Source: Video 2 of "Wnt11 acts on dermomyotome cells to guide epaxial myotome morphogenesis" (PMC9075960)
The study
The authors ask how the dorsal (epaxial) myotome takes shape around the neural tube in medaka embryos. They compare wild type with Double anal fin (Da), a mutant in which a transposon disrupts the dorsal somite enhancer of zic1/zic4, lowering expression of these genes in the dorsal somites.

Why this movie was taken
It is the Da mutant counterpart of a wild-type movie (Video 1). The embryo is Tg(zic1:GFP);Da at the 24-somite stage (about 2.4 days after fertilisation), immobilised and imaged live by confocal microscopy. GFP, driven by zic1 promoter and enhancers, is used to show dorsal somite cells; zic1 is also expressed in neural tissue. Single greyscale panel, dorsal view, anterior to the left, 15th somite in the centre; the somites lie on either side of the neural tube. The caption identifies the very bright cell at the bottom as a melanophore. Z-stacks every 10 min; the printed clock is in minutes, 0 to 890. Scale bar 50 µm.

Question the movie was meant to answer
How do the shape and behaviour of dorsal somite cells change over time in the Da mutant, compared with wild type?

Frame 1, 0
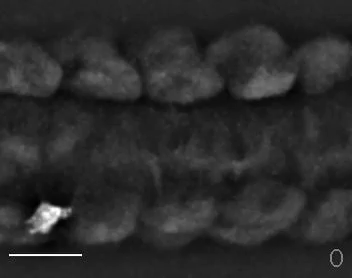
The dorsal somites are paired blocks of tissue flanking the neural tube, and their upper cells will build the epaxial myotome. In fish generally, this muscle later grows upward until the left and right halves enclose the neural tube. Zic1 and Zic4 are transcription factors that give the dorsal somite its identity. In Da, the transposon lowers their expression there, so the movie asks whether dorsal cells still change shape, move and extend over the neural tube without the full Zic dose. GFP reports zic1 regulatory activity rather than Zic protein, so labelled cells need not have normal Zic function.

At the start, the somites on both flanks express the reporter and form separate, rounded blocks divided by dark clefts. Their medial edges are mostly smooth, with no obvious long protrusions, and the wide neural tube between them is not covered by somite tissue. Signal varies within and between somites; the weaker flank may simply lie deeper or tilted. Faint GFP along the midline fits neural zic1 expression. A thin, curved process reaches from there toward one somite row, and could belong to a neural or neural crest cell. The melanophore's brightness probably comes from its pigment or autofluorescence, not zic1 activity.

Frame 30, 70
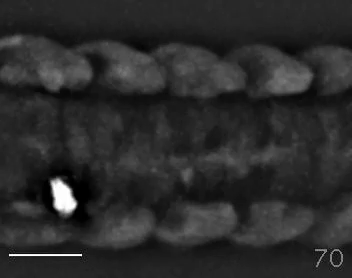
The Da dorsal somite cells do not yet advance over the neural tube in this first hour or so. Each somite stays a compact, cohesive block with a mostly smooth medial edge, and the gap between the two rows stays open. The blocks now look flatter and more slanted, overlapping like scales, but their outlines waver from one time point to the next while the whole trunk shifts about 15 µm posteriorly, so rolling or drift of the embryo could explain much of this. A small rounded bulge on the medial edge of one anterior somite may be a cell beginning to protrude, though a single appearance cannot establish that.

The melanophore is the most active cell. It draws in its pointed process within about 10 minutes and does not follow the trunk's shift, so it slips back about 15 µm along the somites by 50. It then lengthens and shifts roughly 10 µm toward the midline, more than the tissue around it. This probably reflects neural crest-derived motility, independent of the somites. The curved process noted earlier shortens, lengthens again by 40–50 and is a stub at 70, and it never reaches the somites; focal change could account for some of this.

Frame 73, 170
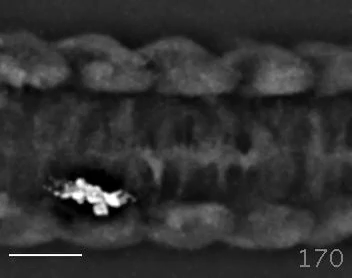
The Da dorsal somite cells still do not advance over the neural tube. The gap between the rows is essentially unchanged, and each somite holds together as a block. One mid-row somite puts out a short, pointed protrusion at clock 130, but it is gone by 150, so these cells may probe medially without sustaining an extension. The earlier anterior bulge did not grow out either; that edge only becomes uneven. The anterior somites look shifted forward and more arched at 170, which could be embryo drift or roll.

The melanophore rounds up by 80, re-extends, then from 130 polarises along the body axis. It spreads to about 60 µm, its centre moving posteriorly beside the somites. Its patchy signal probably reflects pigment spreading through a flattening cell.

In the neural tube, GFP resolves into a midline band, probably roof plate, with transverse strands that may be neuroepithelial cells or a change of focal depth. The midline stub noted earlier lengthens again, so its shortening was not a lasting retraction.

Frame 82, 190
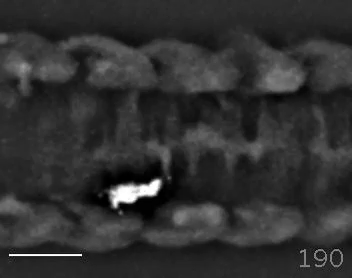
The Da somite cells still make no collective advance over the neural tube, and the rows stay equally far apart. One anterior somite does put out a blunt peg, roughly 10 µm beyond its medial edge by 190. This is clearer than the earlier bulges and could be a somite cell extending medially, although an overlying neural crest cell could look similar. Nearby, a mid-row somite shows a small point at 180 that is reduced to a faint, separate strand by 190, so sustained extension remains unproven.

The melanophore now turns its stretched shape into net movement. Its rear retracts about 45 µm while its front advances about 18 µm, shortening the cell from about 60 to 36 µm. It passes through a lobed shape at 180 and becomes a compact bar by 190. Rear retraction probably depends on adhesion release and actomyosin contraction; embryo drift explains only a minor part. Its front now lies near the midline process, but contact cannot be judged within the dark processing halo.

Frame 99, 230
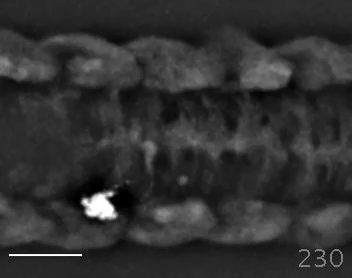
The Da dorsal somite cells still probe without holding their extensions. The anterior peg, the clearest so far, is gone by 200. Despite an uneven edge at 210, that somite is smooth again by 230, and the gap over the neural tube has not narrowed. On the opposite row, a small bulge at a somite's medial edge at 220 is followed by a separate round body, about 7 µm across, some 15 µm nearer the midline at 230. This could be a cell leaving the edge or an unrelated migratory cell; 10-minute sampling cannot link them.

The melanophore reverses. Its leading tip reaches the end of the midline process at 200, and it stretches to about 55 µm at 210. It then bends and withdraws to about 25 µm by 230, leaving specks that may mark retraction fibres. After allowing for roughly 10 µm of anterior drift, its centre still moves back anteriorly and toward the somites. Contact-triggered retraction is possible, but it also cycled this way earlier without obvious contact. The midline process stays in place, so it is not pulled along.

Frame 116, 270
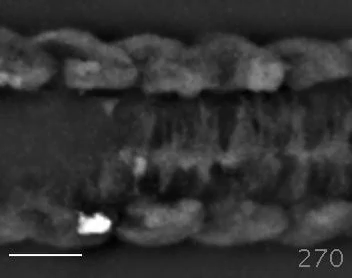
The Da dorsal somite cells remain cohesive and still do not spread over the neural tube; both rows keep compact blocks with largely smooth medial edges. A low bulge on one mid-row somite at 270 is no more than earlier brief probing. A small triangular GFP-positive body beside an anterior somite persists from 250 to 270, about 10 µm from its edge. It could be a separated cell, but it lies where a neural strand ended earlier, so it is not evidence of somite extension. The round body seen at 230 is gone by 240.

The midline cell lengthens its process until 250, then gathers into a compact body by 260–270, leaving a thin thread. Its cell body may be rounding up or moving along the process.

The melanophore withdraws its last fine processes by 250 and then stays compact, about 23 µm long. Its roughly 12 µm lateral shift nearly matches the midline's 10 µm shift, so slight embryo roll probably explains most of it.

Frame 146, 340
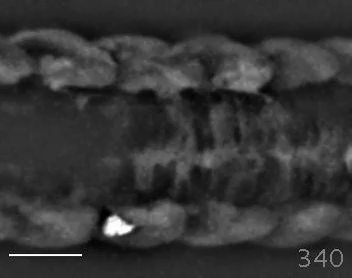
The Da dorsal somite cells show repeated local probing but still no spread over the neural tube; the gap between rows stays near 75 µm. The mid-row bulge from 270 grows into a blunt lobe by 290, flattens by 310–320, then reappears at about the same place at 340. This site may therefore be persistently active, rather than showing just one brief probe. The anterior somite also carries a small lobe at its front medial corner at 340, but neither leads a sustained advance. The separate triangular body persists, roughly keeping pace with the tissue's anterior drift.

The melanophore crosses a somite boundary. It re-extends to about 42 µm at 280, trailing fine processes anteriorly, then gathers in its rear and is about 21 µm long by 340, over the next somite's front. Allowing for drift, it moves roughly 30 µm posteriorly, probably by rear retraction.

The compact midline cell briefly extends its process at 290, then is lost from view by 310; it may have flattened, dimmed or changed depth.

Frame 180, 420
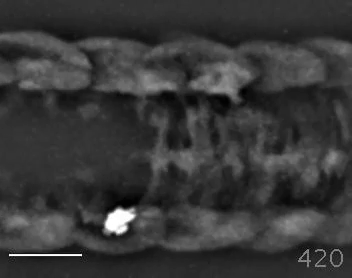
The Da dorsal somite cells make two local changes at their medial edge but do not spread over the neural tube, and the gap stays near 78 µm. The brightest mid-row somite forms a small point at its posterior medial corner by 390, which lengthens to a peg of about 7 µm by 420. Persisting for roughly 30 minutes suggests active protrusion rather than flicker. On the anterior somite, the front corner lobe does not retract: at 360–380 it stands out as a rounded, strongly GFP-positive body at about twice the signal of the somite behind it, and by 420 it lies flat along the medial edge. It is probably one cell, or a few, with high zic1 reporter activity settling on the margin. The mid-row lobe seen at 340 flattens by 350.

The melanophore stays compact, about 20 µm long. It holds its place while the tissue drifts about 15 µm anteriorly, so it probably moves a similar distance posteriorly along its somite, ending nearer the medial edge.

In the neural tube, the front of the midline GFP band thins and fades, its end receding about 25 µm relative to the somites; reduced expression, cell rearrangement or focal depth could explain this. Behind it, a transverse strand tapers and reaches toward the somites by 420, possibly a neuroepithelial or neural crest cell process.

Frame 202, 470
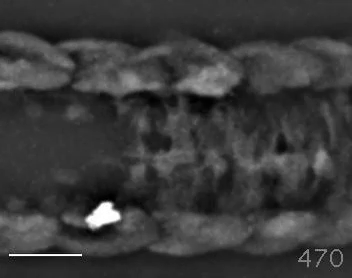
The Da dorsal somite cells again fail to keep an extension. The peg at the brightest somite's posterior medial corner shortens by 430 and is gone by 440, leaving a smooth margin, so it lasted about 40 minutes at most. The anterior somite's strongly GFP-positive corner stays in place along its edge. The cells can evidently protrude, but rarely: at this clock the wild-type embryo in Video 1 has thin, bright processes along most of its medial edge, roughly twice as many per length as here. Its gap over the neural tube is still just as open, so the open gap, still near 80 µm here, is normal for this stage and the scarcity of protrusions is what differs. Lower Zic1/Zic4 probably contributes, although this compares one embryo of each kind.

The melanophore stays compact, about 23 µm long, changing from a lobed to a more triangular outline. It holds its place beside the somite, and its displacement at 470 mostly follows an abrupt 10 µm anterior shift of the whole embryo.

In the neural tube, the transverse process reaching toward the somites is lost by 430. The strand it came from narrows between two swellings by 450, perhaps as cell bodies gather GFP. The midline band stops receding and shows faint forward threads from 450, though changing focal depth could contribute.

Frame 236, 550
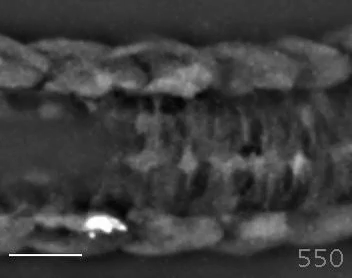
The Da dorsal somite cells still do not spread over the neural tube, and the gap stays near 80 µm. The posterior medial corner of the brightest somite forms a small point again from about 500 to 540, but it is only a blunt corner by 550. Activity returning where the earlier peg withdrew suggests a local site that can start protrusions without yet stabilising them.

The melanophore first loses ground. It turns ragged and stretches obliquely by 490, rounds up by 510, and by 520 has slipped about 12 µm anteriorly relative to the somites and about 12 µm away from the midline, onto its somite. It then reverses: between 520 and 550 the tissue drifts about 13 µm anteriorly while the cell goes the other way, so it travels roughly 30 µm posteriorly along its somite. It ends with a tapered front at the next boundary and a speck behind, perhaps a retraction remnant.

In the neural tube, the small GFP-positive body at the front of the midline band is lost by 510, so the band's front recedes again. Behind it, one midline cell sharpens into a diamond with transverse processes, probably a roof plate or neuroepithelial cell, though focal depth may contribute.

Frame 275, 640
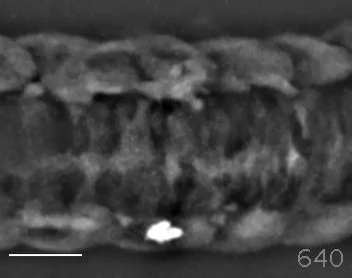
The Da dorsal somite cells become more protrusive at their medial edge, though the neural tube stays uncovered and the gap near 80 µm. In the brightest somite, the posterior medial corner that made earlier short-lived points sends out another by 590. It grows into an oblique peg by 620 and a knob-like tip by 640, roughly 8 µm beyond the margin, while dark gaps open within the somite. Its cells are probably loosening locally. The next posterior somite sharpens into a point by 610, which briefly seems continuous with a neural strand at 620. In the opposite row, a strongly GFP-positive band, lying along the body axis, now lines the medial part of the somite the melanophore has left; it was partly hidden by that cell's halo, so it may have formed earlier. Small GFP-positive bodies also appear near several somite boundaries; they could be somite or neural crest cells. In wild type (Video 1) a bright medial fringe with many thin processes is already present hours before this, so the Da cells appear late as well as sparse in protruding.

The melanophore crosses the boundary. It stretches to about 42 µm by 560, then draws in its rear and moves about 25 µm posteriorly by 580, before slowing and compacting.

The midline band's front returns by 580, fades by 620 and partly returns by 640, so its earlier recession probably reflected focal depth rather than lost expression.

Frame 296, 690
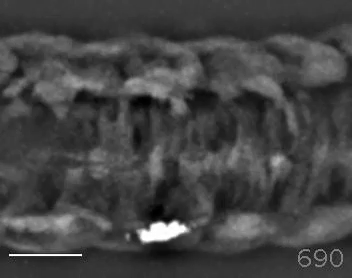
The Da dorsal somite cells now hold protrusions longer, but as isolated cells or small groups rather than an advancing sheet, and the gap stays near 80 µm. The peg at the brightest somite's posterior medial corner persists throughout, still with a knob-like tip roughly 10 µm beyond the margin. Visible since about 620, it outlasts the earlier 40-minute limit, so stabilisation is not wholly lost. The next posterior somite's point repeatedly appears continuous with a curved strand reaching about 30 µm over the neural tube. Because that strand was separate at 640, overlap with a neural or neural crest cell is as plausible as somite extension. The anterior somite's medial edge becomes ragged, with small bodies beside it, suggesting local loosening. In the opposite row, a boundary body appears to join the anterior somite as a curved arm by 690.

The melanophore stays compact until 670, then extends posteriorly from about 25 to 36 µm by 680. It holds position against roughly 10 µm of anterior drift, so it gains ground posteriorly.

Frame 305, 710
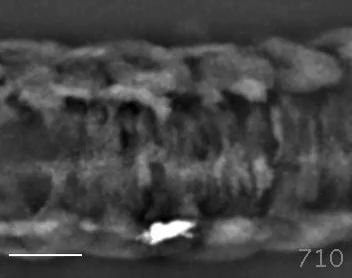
The Da dorsal somite cells sustain one protrusion but still do not form an advancing sheet, and the gap over the neural tube stays near 80 µm. The peg at the brightest somite's posterior medial corner, present since about 620, appears as a knob on a narrow neck at 700. By 710 it is a broader wedge continuous with the medial margin, perhaps because cell material or a neighbour fills in behind the tip, though its reach is little greater. The next posterior somite separates from the curved strand by 700 and ends in a blunt lobe by 710, so that strand was probably an overlapping neural or neural crest process. In the opposite row, the curved arm also breaks up, leaving a small isolated body, so it was not a stable extension.

The rounded posterior midline cell stretches transversely to about 25 µm, although focal change could contribute. The melanophore tapers at its front, trails a thin rear process and gains roughly 10 µm posteriorly relative to the somites.

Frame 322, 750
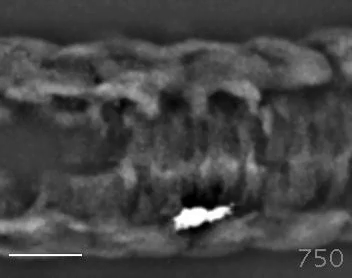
The Da dorsal somite cells now protrude at several sites at once, as separate pegs rather than a fringe, and the gap over the neural tube remains near 80 µm between them. The brightest somite's peg persists, narrowing to a knob by 730 and broadening again by 750; the filling-in suggested at 710 is therefore not a steady advance. In the next posterior somite, the blunt posterior lobe bends into a hooked arm, its tip roughly 7 µm farther medially. Beside that somite's front boundary, a small knob present since about 650 lengthens into a second peg from 730, leaving a dark arch between the two. These margin-connected, progressively growing extensions fit active somite cell protrusion better than focal change. Reduced Zic dosage evidently does not abolish late protrusion. The lack of a sheet-like advance is not in itself a defect, because wild-type cells (Video 1, which ends at 640) also extend individually while the gap stays open.

The melanophore surges posteriorly by 720, compacts to about 32 µm by 730, then stretches to about 41 µm. Allowing for drift, it travels nearly 30 µm, reaching the next somite's medial edge as its rear keeps following.

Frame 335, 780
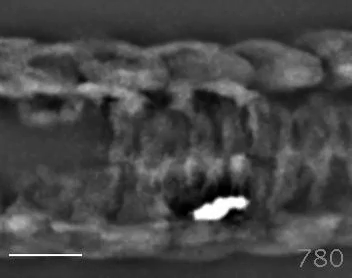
The Da dorsal somite cells keep their late protrusions attached but gain no ground, so the neural tube stays uncovered across roughly 80 µm. The brightest somite's peg blunts into a squarish lobe with about the same reach. In the next posterior somite, the slender front peg is still long at 770, then becomes a shorter, broader wedge by 780, while the hooked arm straightens and loses some medial reach. These sites probably adhere long enough to persist but do not pull neighbours forward. The arm's tip now lies close to a neural strand, so apparent continuity there may be overlap.

Beside the anterior somite, small GFP-positive bodies resolve by 770 into a U-shaped chain bowing about 20 µm medially. Its ends approach the margin, suggesting loosely linked somite cells, although neural crest cells or focal change could look similar.

The melanophore stays 37–40 µm long and moves about 12 µm posteriorly, mostly after 770, and about 7 µm toward the midline. Because nearby tissue drifts anteriorly, it gains over 20 µm along the trunk.

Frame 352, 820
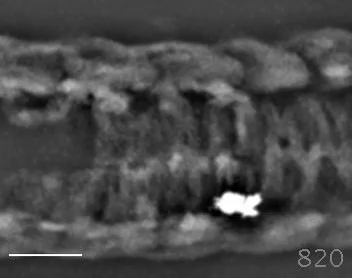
The Da dorsal somite cells keep several protrusions attached and reshape them without gaining much reach, and the neural tube stays open across about 80 µm. The brightest somite's peg remains a rounded lobe with little added reach. The next posterior somite's front peg swells into a knob by 800 and slants roughly 5 µm farther medially by 810, but is a dimmer stalk with a small tip body by 820. The hooked arm blunts, then again seems to join a neural strand, probably by overlap. The anterior U-shaped chain blurs while anterior neural tissue comes into view, then returns as that tissue disappears at 820; changing focal depth probably explains this, so the chain itself likely persists.

The melanophore moves stepwise: its front advances about 7 µm by 800, its rear follows by 810, and its front forks at 820 as the cell shortens to about 32 µm. Allowing for anterior drift, it gains about 20 µm posteriorly. A bright somite patch appears where it had been, possibly unmasked from its halo.

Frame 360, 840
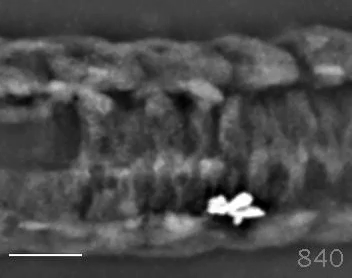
The Da dorsal somite cells keep their attached protrusions but still do not spread as a sheet, leaving about 80 µm of neural tube uncovered. In the somite behind the brightest one, the hooked arm parts from the neural strand and by 840 ends as a smooth, oblique lobe. The strand only follows the tissue's anterior drift, which supports overlap rather than a lasting somite extension. That somite's front peg fills out from a dim stalk into a broad, rounded lobe with little added reach, so its dimming at 820 was not withdrawal; spreading cell material, a neighbour moving in or focal change could explain this. The brightest somite's peg also gains little ground.

The melanophore holds its shape until 830, then lengthens from about 32 to 40 µm. Its forked front opens into two long arms, and a short side process points toward the somite. Allowing for roughly 8–10 µm of anterior drift, its front gains about 12 µm posteriorly and its rear about 5 µm. The splayed front probably explores several paths before one dominates.

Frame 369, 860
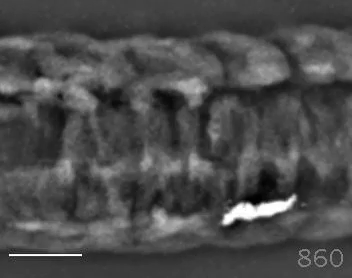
The Da dorsal somite cells keep their pegs attached to the medial margin and mainly turn or reshape them, with roughly 80 µm of neural tube uncovered. In the somite behind the brightest one, the oblique lobe redirects its tip from posterior to medial by 860, gaining only a few micrometres of reach at most. Its new end again lies near a neural strand, so apparent continuity is probably overlap. That somite's front peg looks narrower, weakening the idea of steady filling-in, while the brightest somite's peg hardly changes.

The melanophore resolves its forked front in favour of the somite-side arm. By 850 its old rear has withdrawn, leaving specks, and that arm lengthens. By 860 the midline-side arm is absorbed, and the short side process probably becomes the tail. The cell stretches from about 40 to 51 µm, its front tilting toward the midline. Allowing for roughly 7–10 µm of anterior drift, its front gains nearly 30 µm and its rear almost 20 µm, consistent with one arm winning and the others retracting.

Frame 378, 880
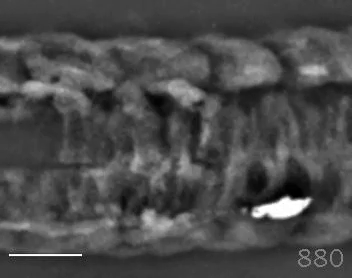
The Da dorsal somite cells redirect protrusions rather than advance with them, leaving about 80 µm of neural tube uncovered near the end of the recording. In the somite behind the brightest one, the lobe that had turned medially swings back to a posterior-medial slant by 870 and stays there. Its tip gains several micrometres along the trunk after allowing for drift, but almost no medial reach, so the turn at 860 did not begin a sustained extension. A small round body now lies beside the tip; it probably belongs to the neighbouring neural strand, as the two remain partly separate. The brightest somite's peg stays attached without clear advance.

The melanophore completes its move mainly by bringing up its rear. Allowing for drift, the rear gains about 15 µm by 870 and about 11 µm more by 880, while the front gains about 10 and then 6 µm, so the cell shortens from about 51 to 41 µm. Most of the specks shed behind it fade by 880, fitting retraction remnants.

The front of the midline band recedes again, probably largely through focal change.

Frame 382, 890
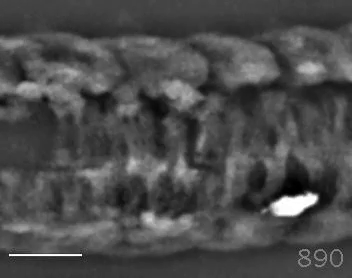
The Da dorsal somite cells end the recording still protruding locally, with about 80 µm of neural tube uncovered. In the somite behind the brightest one, the oblique lobe shortens into a broader, compact body with almost no added medial reach. The front peg again shows a small knob near its tip, and the brightest somite's peg looks frayed where it meets neural strands, so overlap may exaggerate its reach. Over nearly 15 hours, these cells progress from brief probes to attached, blunt pegs at a few sites. Wild-type cells (Video 1) make thin, bright processes along most of the edge within about 5–7 hours, while their gap stays equally open. Lowered Zic1/Zic4 therefore probably delays protrusion and makes it sparser and blunter; whether it prevents the later covering of the neural tube lies beyond this recording.

The melanophore continues its rear-led catch-up. Its rear advances about 12 µm and its front about 4 µm, each plus roughly 3 µm of anterior drift. The cell shortens from about 41 to 33 µm and trails a thin remnant, consistent with contractile rear retraction.

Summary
The dorsal somites supply the epaxial myotome, which must eventually rise over the neural tube. Zic1 and Zic4 help give these cells dorsal identity, and Da lowers their expression. From 0 to about 340 min, the Da somites remain cohesive blocks, becoming flatter and more slanted, and only probe medially with brief bulges. From 390 to 430, one somite's posterior medial corner extends a peg, but loses it by 440. Meanwhile strongly GFP-positive cells settle along parts of the medial edge, at an anterior somite's front corner from about 320 and as an axial band in the opposite row, clear by 580. After about 590 the edges loosen and protrusions last longer: a new peg persists from about 620 to the end, and neighbouring sites join it by 750. These stay separate, blunt and short, leaving about 80 µm of neural tube uncovered at 890. In the neural tube, GFP resolves into a midline band and transverse strands, with focal depth affecting their appearance. A melanophore travels posteriorly beside the somites by repeatedly stretching and retracting its rear, with some reversals, independently of the somite cells.

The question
Da dorsal somite cells change from compact blocks with mostly smooth edges (0, 270) to locally loosened tissue with blunt pegs and lobes (640, 780, 890). In wild type (Video 1), cells at the medial edge send out thin, bright processes from about 120–180, and by 300–420 these fringe most of the edge. Between 360 and 540 the wild-type edge carries roughly 3.5–4 projections per 100 µm, the Da edge about 1.5; Da rises to about 3–3.5 only after 630, partly because neural strands overlap the edge. The gap between the rows stays similarly open in both, changing little through 640. The visible difference is therefore later, fewer and blunter protrusions, not a failure to close over the neural tube, which neither embryo does in this time. Lowered Zic1/Zic4 probably causes this, but the comparison is one embryo of each kind, differences in exact stage, tilt and display scaling remain possible, and Video 1 ends at 640. Overlap, drift, changing focal depth and 10-minute sampling also obscure fine protrusions and individual cell identities.

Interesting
1. Protrusions recur at posterior medial corners and near somite boundaries, while posterior, younger somites stay smoother at 780 and 890. In wild type the fringe also appears first anteriorly and spreads posteriorly, so somite maturation probably licenses protrusion, and Da may slow or weaken that step. I am moderately confident, although tilt could contribute. Membrane-labelled mosaic cells, imaged faster in somites of matched age in several embryos, would test this.

2. The melanophore moves about 300 µm posteriorly relative to the tissue, mainly in stretch-and-retract cycles, but it slips back at least twice, by about 12 µm at 190–250 and again at 470–520. I am confident that it moves, but less so about guidance, since it is one cell. Its strong signal in the GFP channel is odd for melanin; medaka leucophores fluoresce under a GFP filter (PMC7593555), so brightfield imaging should confirm its type. Tracking many pigment cells, with local matrix or guidance-cue disruption, would show whether the somite and neural tube surfaces steer it.

3. Small GFP-positive bodies appear beside the somite margins, including a U-shaped chain at 770–780. They could be loosened somite cells, meaning weak cohesion, or neural crest cells. My confidence in either identity is low. Wild type also has separate bright cells by its medial edges, so they are not peculiar to Da. Photoconversion of single somites combined with a neural crest reporter would identify them.

